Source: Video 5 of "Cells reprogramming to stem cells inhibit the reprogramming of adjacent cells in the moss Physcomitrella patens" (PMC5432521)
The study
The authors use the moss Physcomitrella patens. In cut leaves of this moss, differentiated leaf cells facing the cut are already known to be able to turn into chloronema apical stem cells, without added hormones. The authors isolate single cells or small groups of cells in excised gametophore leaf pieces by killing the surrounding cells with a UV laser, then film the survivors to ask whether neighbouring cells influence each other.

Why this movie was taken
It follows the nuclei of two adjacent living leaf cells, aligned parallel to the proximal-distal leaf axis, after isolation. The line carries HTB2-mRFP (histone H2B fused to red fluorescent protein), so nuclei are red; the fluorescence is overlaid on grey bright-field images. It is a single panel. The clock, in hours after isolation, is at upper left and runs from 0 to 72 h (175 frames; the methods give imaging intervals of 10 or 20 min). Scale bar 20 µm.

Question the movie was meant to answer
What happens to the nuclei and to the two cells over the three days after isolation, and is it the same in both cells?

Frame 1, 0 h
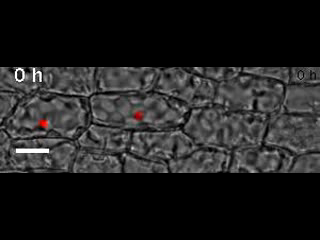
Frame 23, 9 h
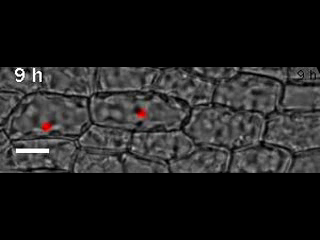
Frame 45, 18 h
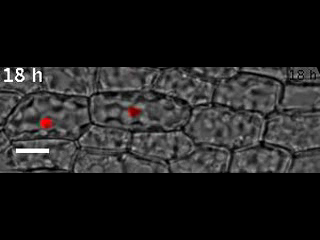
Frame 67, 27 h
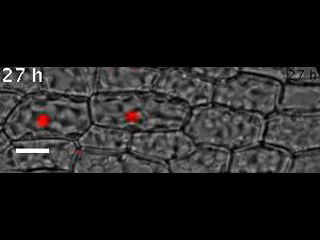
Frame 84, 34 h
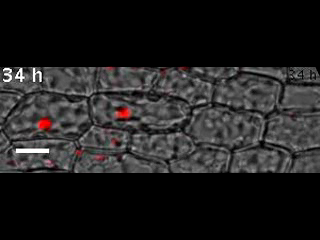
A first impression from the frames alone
The losing cell enlarges its nucleus and gains histone signal, then loses both without dividing. Frames: the nucleus grows with its partner's until about 24-27 h, holds to about 38 h, then becomes a small flat oval. Per the notes, HTB2-mRFP roughly doubles, then returns near its 0 h level, while the inner nucleus next door stays bright. The background does not explain a reversal. Inference: if the doubling reflected S phase, a return without mitosis would require histone eviction or degradation on replicated DNA. If it did not, the early response is histone loading or chromatin opening that can be undone. Either way the cell appears to enter and then leave a reversible primed state.

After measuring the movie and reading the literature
Losing cell's nucleus swells, then partly shrinks
In this one pair of isolated moss leaf cells, the cell that fails to become a stem cell swells its nucleus to about twice the area and later partly shrinks it without dividing, as the authors already report, while its apparent gain and loss of histone cannot be separated from display scaling.

When two neighbouring moss leaf cells are left alive, often only one becomes a growing stem cell: 33 of 47 parallel pairs at 72 h. The first reader saw the losing cell enlarge its nucleus, gain histone signal and lose both without dividing, and proposed S phase followed by histone removal, or a reversible loading of chromatin.

What cannot be tested comes first: volume, DNA content and absolute histone signal of this cell. The file is a displayed overlay, from planes chosen among 9-15 and a channel difference, and it is the only histone movie.

The size half is real in this one cell. Its nucleus grows from about 32 to 62-63 um2 by 24-40 h, in step with its partner, then declines to 43-45 um2 by 68-72 h. It stays about 35-40% above its start. Much of the fall is narrowing of one axis near the wall, so part may be shape.

The histone half does not stand as a measurement. Displayed red doubles and returns to 1.04x, but the rise follows area with slope 1.04 under a peak pinned near 255. In four single frames the nucleus falls to 0.32-0.39. In three of these another nucleus is in mitosis, and the losing nucleus and dead-cell debris dim together without blur, so the display scale changes. Frame 173 fits less well: no mitosis is in view and debris does not change. Outside the dips, per-frame scaling is not shown. One residue survives: the ratio to the inner neighbour falls from 1.08 to 0.70 and to the filament nucleus from 1.10 to 0.85. Focus, flattening, neighbour gain or true loss could produce it.

The source paper already reports the biology. It plots the rise and fall in Fig. 4c, clear in one of three pairs and slight in two, and in 20 pairs in Supplementary Fig. 2b, about 31, 62 and 49 um2. Intact cells stay near 30 um2. EdU marks only growing cells in 21 of 21 pairs, against the S-phase branch. The authors conclude that losing cells are partly reprogrammed and then brought back or return by themselves; a later paper repeats this. Protonema reporters also rise and fall in some losing cells.

Best reading, about 80%: replication-free expansion with partial, variable reversal, already published, plus a mostly display-made doubling. Reversible histone loading remains possible at 8-10%; H2B.8 eviction without replication is known in Arabidopsis seeds. Raw z-stacks at fixed exposure would decide.

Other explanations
1) Real H2B gain then loss in a non-replicating nucleus. For: late relative dimming, intervals exclude 1 against both neighbours. Against: no absolute scale, single plane, early rise proportional to area. About 10%; not excluded.
2) S phase then histone removal. For: apparent doubling. Against: EdU only in growing, dividing cells, 21 of 21 pairs. About 2%.
3) Shape only: the nucleus flattens against the side wall and is seen edge-on at constant volume. For: minor axis falls while major holds; it moves towards the wall. Against: mean of 20 pairs falls 62 to 49 um2, though also a two-dimensional area. About 25% as a large contributor in this cell; overlaps the best explanation.
4) Focus. For: planes were chosen. Against: defocus would broaden, and the nucleus narrows; dips fit scaling with little or no blur. Possible contributor to late dimming.
5) Bleaching. Against as sole cause: inner and filament nuclei do not fade alike, though they could make new histone.
6) Dying cell. Outline and nucleus persist to 72 h; in another pair the non-stem cell protruded after its partner was killed (Fig. 3j). Unlikely.

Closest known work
Nearest: PMC5432521 (source, opened): same nuclear expansion and partial reversal, same reading. What is left as new is only histone amount, which this movie cannot measure.
PMC6511839 (opened, passages): restates that nuclear expansion occurs in both cells of a pair and diminishes in the non-reprogrammed one, suggesting active reversion.
PMC12316476 (opened, passages): wounding gives a relaxed chromatin state in reprogramming moss leaf cells and a possible incomplete-reprogramming cluster; no live histone signal or reversal in the passages read.
PMC5290140 (opened, passages): cut-facing cells protrude without dividing under aphidicolin, so early reprogramming need not include cell-cycle progression; no nuclear reversal in the passages read.
PMC13458839 (opened, passages): replication-independent eviction of variant H2B.8 in imbibing Arabidopsis seeds; different variant, organism and setting.

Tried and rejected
Displayed red sum as histone content: rejected (slope 1.04 with area, peak near 255, scene-wide dips). Defocus as cause of the dips or of the shrinkage: not favoured (shape kept in the dips; nucleus narrows). Uniform bleaching: rejected. Exact repeated frames: none, minimum difference 1.59. My earlier late correlation of 0.64-0.72 was produced by frame 173; without it r is 0.19 and 0.01, so I no longer use it. Exact per-frame normalisation throughout: not shown, only at the dips. GFP movies as replicates: no histone marker. Seven literature searches gave no report of H2B-mRFP loss in non-dividing moss leaf cells; limited to open titles and abstracts.

